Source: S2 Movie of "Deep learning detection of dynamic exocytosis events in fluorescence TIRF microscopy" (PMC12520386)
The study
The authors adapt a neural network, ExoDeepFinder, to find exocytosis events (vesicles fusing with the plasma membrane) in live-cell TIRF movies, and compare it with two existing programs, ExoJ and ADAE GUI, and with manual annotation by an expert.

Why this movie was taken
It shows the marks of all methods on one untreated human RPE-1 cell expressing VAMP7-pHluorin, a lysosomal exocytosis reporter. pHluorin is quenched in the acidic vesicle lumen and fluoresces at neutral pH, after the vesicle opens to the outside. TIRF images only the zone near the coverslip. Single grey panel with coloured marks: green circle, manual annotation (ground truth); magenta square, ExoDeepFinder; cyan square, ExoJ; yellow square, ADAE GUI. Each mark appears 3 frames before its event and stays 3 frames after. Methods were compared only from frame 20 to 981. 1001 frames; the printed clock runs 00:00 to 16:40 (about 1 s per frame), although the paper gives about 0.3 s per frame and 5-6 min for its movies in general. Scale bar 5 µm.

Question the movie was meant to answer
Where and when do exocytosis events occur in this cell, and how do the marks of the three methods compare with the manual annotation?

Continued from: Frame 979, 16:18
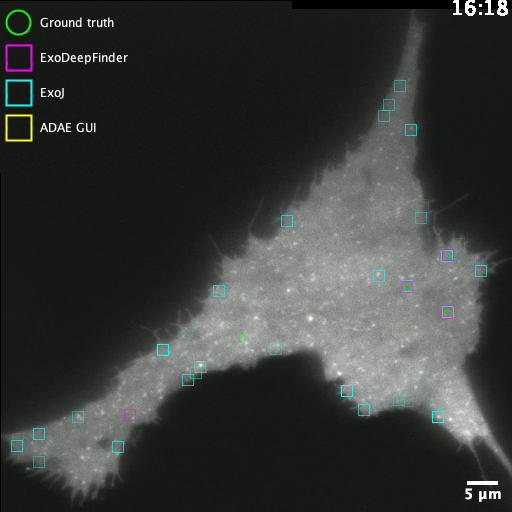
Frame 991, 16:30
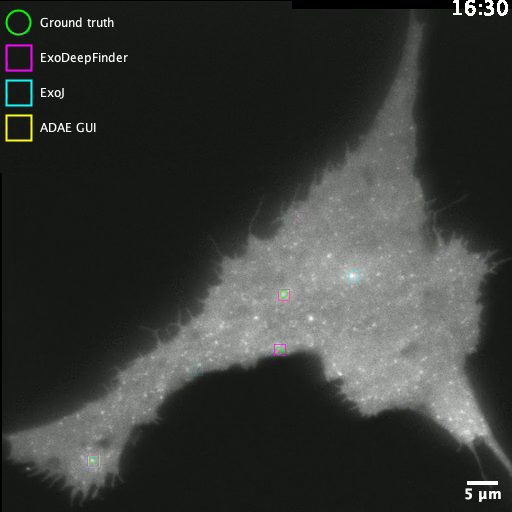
The lysosomes keep fusing in small local groups, and the central body shows two modes of release side by side. Two expert-supported fusions about 5 µm apart flash together at 16:26. VAMP7 at the left one draws in to a compact point that keeps most of its brightness and grows no halo, so it is probably held behind a narrow or resealed pore. The right one stays bright and by 16:30 has a soft halo around its core, so VAMP7 is probably spreading into the membrane from there while some remains at the site, perhaps behind a slowly widening pore. The two right-body flashes of 16:20 are gone by 16:22.

The concave edge and mid-left body carry new sites at 16:30, where the expert and ExoDeepFinder agree, and the outer left arm flashes at 16:28. The persistent spot is unchanged.

ExoJ's many marks vanish almost entirely by 16:24 with no matching flashes, so they were probably not a secretory surge. They coincide with the end of scoring at frame 981, and later marks should not be used to rank the methods.

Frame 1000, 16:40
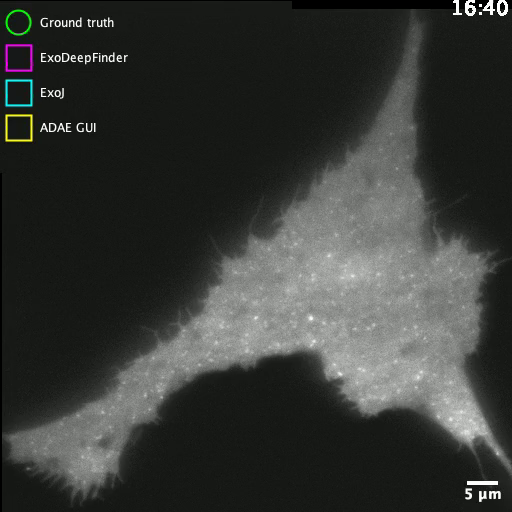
The lysosomes are still fusing as the movie ends, while VAMP7 from the right-hand central fusion of 16:26 spreads away. The bright core of 16:30 weakens by 16:32 within a haze several micrometres across; the haze fades through 16:38, leaving a dim point by 16:40. This continuous loss supports VAMP7 diffusing through the membrane after a prolonged release. The remaining point may be VAMP7 held at the site or gathered into an endocytic pit. Its left-hand partner, opened at the same moment, is still a compact point with no halo, so VAMP7 there has hardly escaped. The authors' S1 movie shows the start of this same recording with a clock of about 0.46 s per frame; on that scale the decay would take about 5 s rather than the clock's 10 s.

By 16:38 the expert marks three further fusions: in the narrow lower-right tail, in the lower-right body, and about 4 µm from the persistent spot near the concave edge. VAMP7 points remain at all three at 16:40. The tail site suggests lysosomes can travel beyond its base, probably along microtubules.

Because scoring has ended, the programs' marks, and their missing ones, say nothing about accuracy here. Cell shape stays steady.

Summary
VAMP7 helps lysosomes fuse with the plasma membrane. Its luminal pHluorin tag is quenched in acid and lights up when a fusion pore releases protons; VAMP7 then spreads into the surrounding membrane. This untreated RPE-1 cell already holds a large surface pool of VAMP7 at 00:00, and the expert marks about 540 fusions in the scored frames, roughly 0.3 per µm² of ventral membrane. No expert mark is clear at 06:40, 09:04, 12:56 and 15:12, and marks bunch at 05:40, 13:04, 14:20 and 15:20, but the counts vary about as much as independent random fusions would. No triggering signal is shown or needed.

Most flashes keep only about a fifth of their brightness seven frames later. At 15:20-15:32 a compact flash becomes a haze, as expected if VAMP7 diffuses, whereas sites such as 09:12, 12:08, 13:16 and the left one of the 16:26 pair hold VAMP7 as a compact point. Cell shape stays steady, so this looks like constitutive secretion. The printed clock is probably too slow: the authors' S1 movie is the start of this recording, at about 0.46 s per frame, so real intervals would be a little under half the clock's values.

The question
The movie largely answers it. The expert marks fusions throughout the run, dense in the central body and tail base and sparse in the upper extension and outer left arm. ExoDeepFinder marks about nine in ten expert events, and those it misses are dim (06:32, 14:20). About 200 further ExoDeepFinder marks have no expert circle, yet typically brighten as much as expert events (13:04), so many are probably real fusions. ExoJ finds roughly a third, favouring bright flashes; its marks made without the expert mostly show no flash, and half lie within 1.5 µm of the cell edge. ADAE GUI finds about one in nine, mainly bright flashes (07:24, 11:06), with very few marks of its own. ExoJ's surge at 16:18 is probably an end-of-scoring artefact, and marks after frame 981 say nothing about accuracy. These shares are approximate, since overlapping marks hide one another.

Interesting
1. VAMP7 leaves some sites slowly (12:08-12:32) or hardly at all (left site, 16:26-16:40), while a fusion opening beside it spreads. Narrow pores could hold it back; resealing before slow reacidification, or endocytic capture, could also contribute. I am fairly sure that the speeds differ, but unsure why. Faster TIRF with brief acid washes and a luminal cargo marker would distinguish open from resealed vesicles.

2. Fusions share fixed places more often than chance allows. About twice as many pairs lie within 1 µm as in random placement (488 against about 240), and still more than when positions are shifted by only 1-2 µm. One mid-upper site fuses about ten times over the whole run and one beside the persistent spot seven times. The pairs are not bunched in time, so lasting docking or supply sites fit better than one vesicle reopening, though one cell is little evidence. In HeLa cells, post-Golgi carriers fuse at hotspots beside focal adhesions (PMC6605799). Image microtubules, adhesions and SNAP23, and test nocodazole.

3. Whether endocytosis balances this delivery cannot be read here. The mean glow stays level to within about 0.3% while background noise grows, which points to bleach-corrected display. Measure surface VAMP7 on raw images with bleaching controls, with and without an acute block of endocytosis.

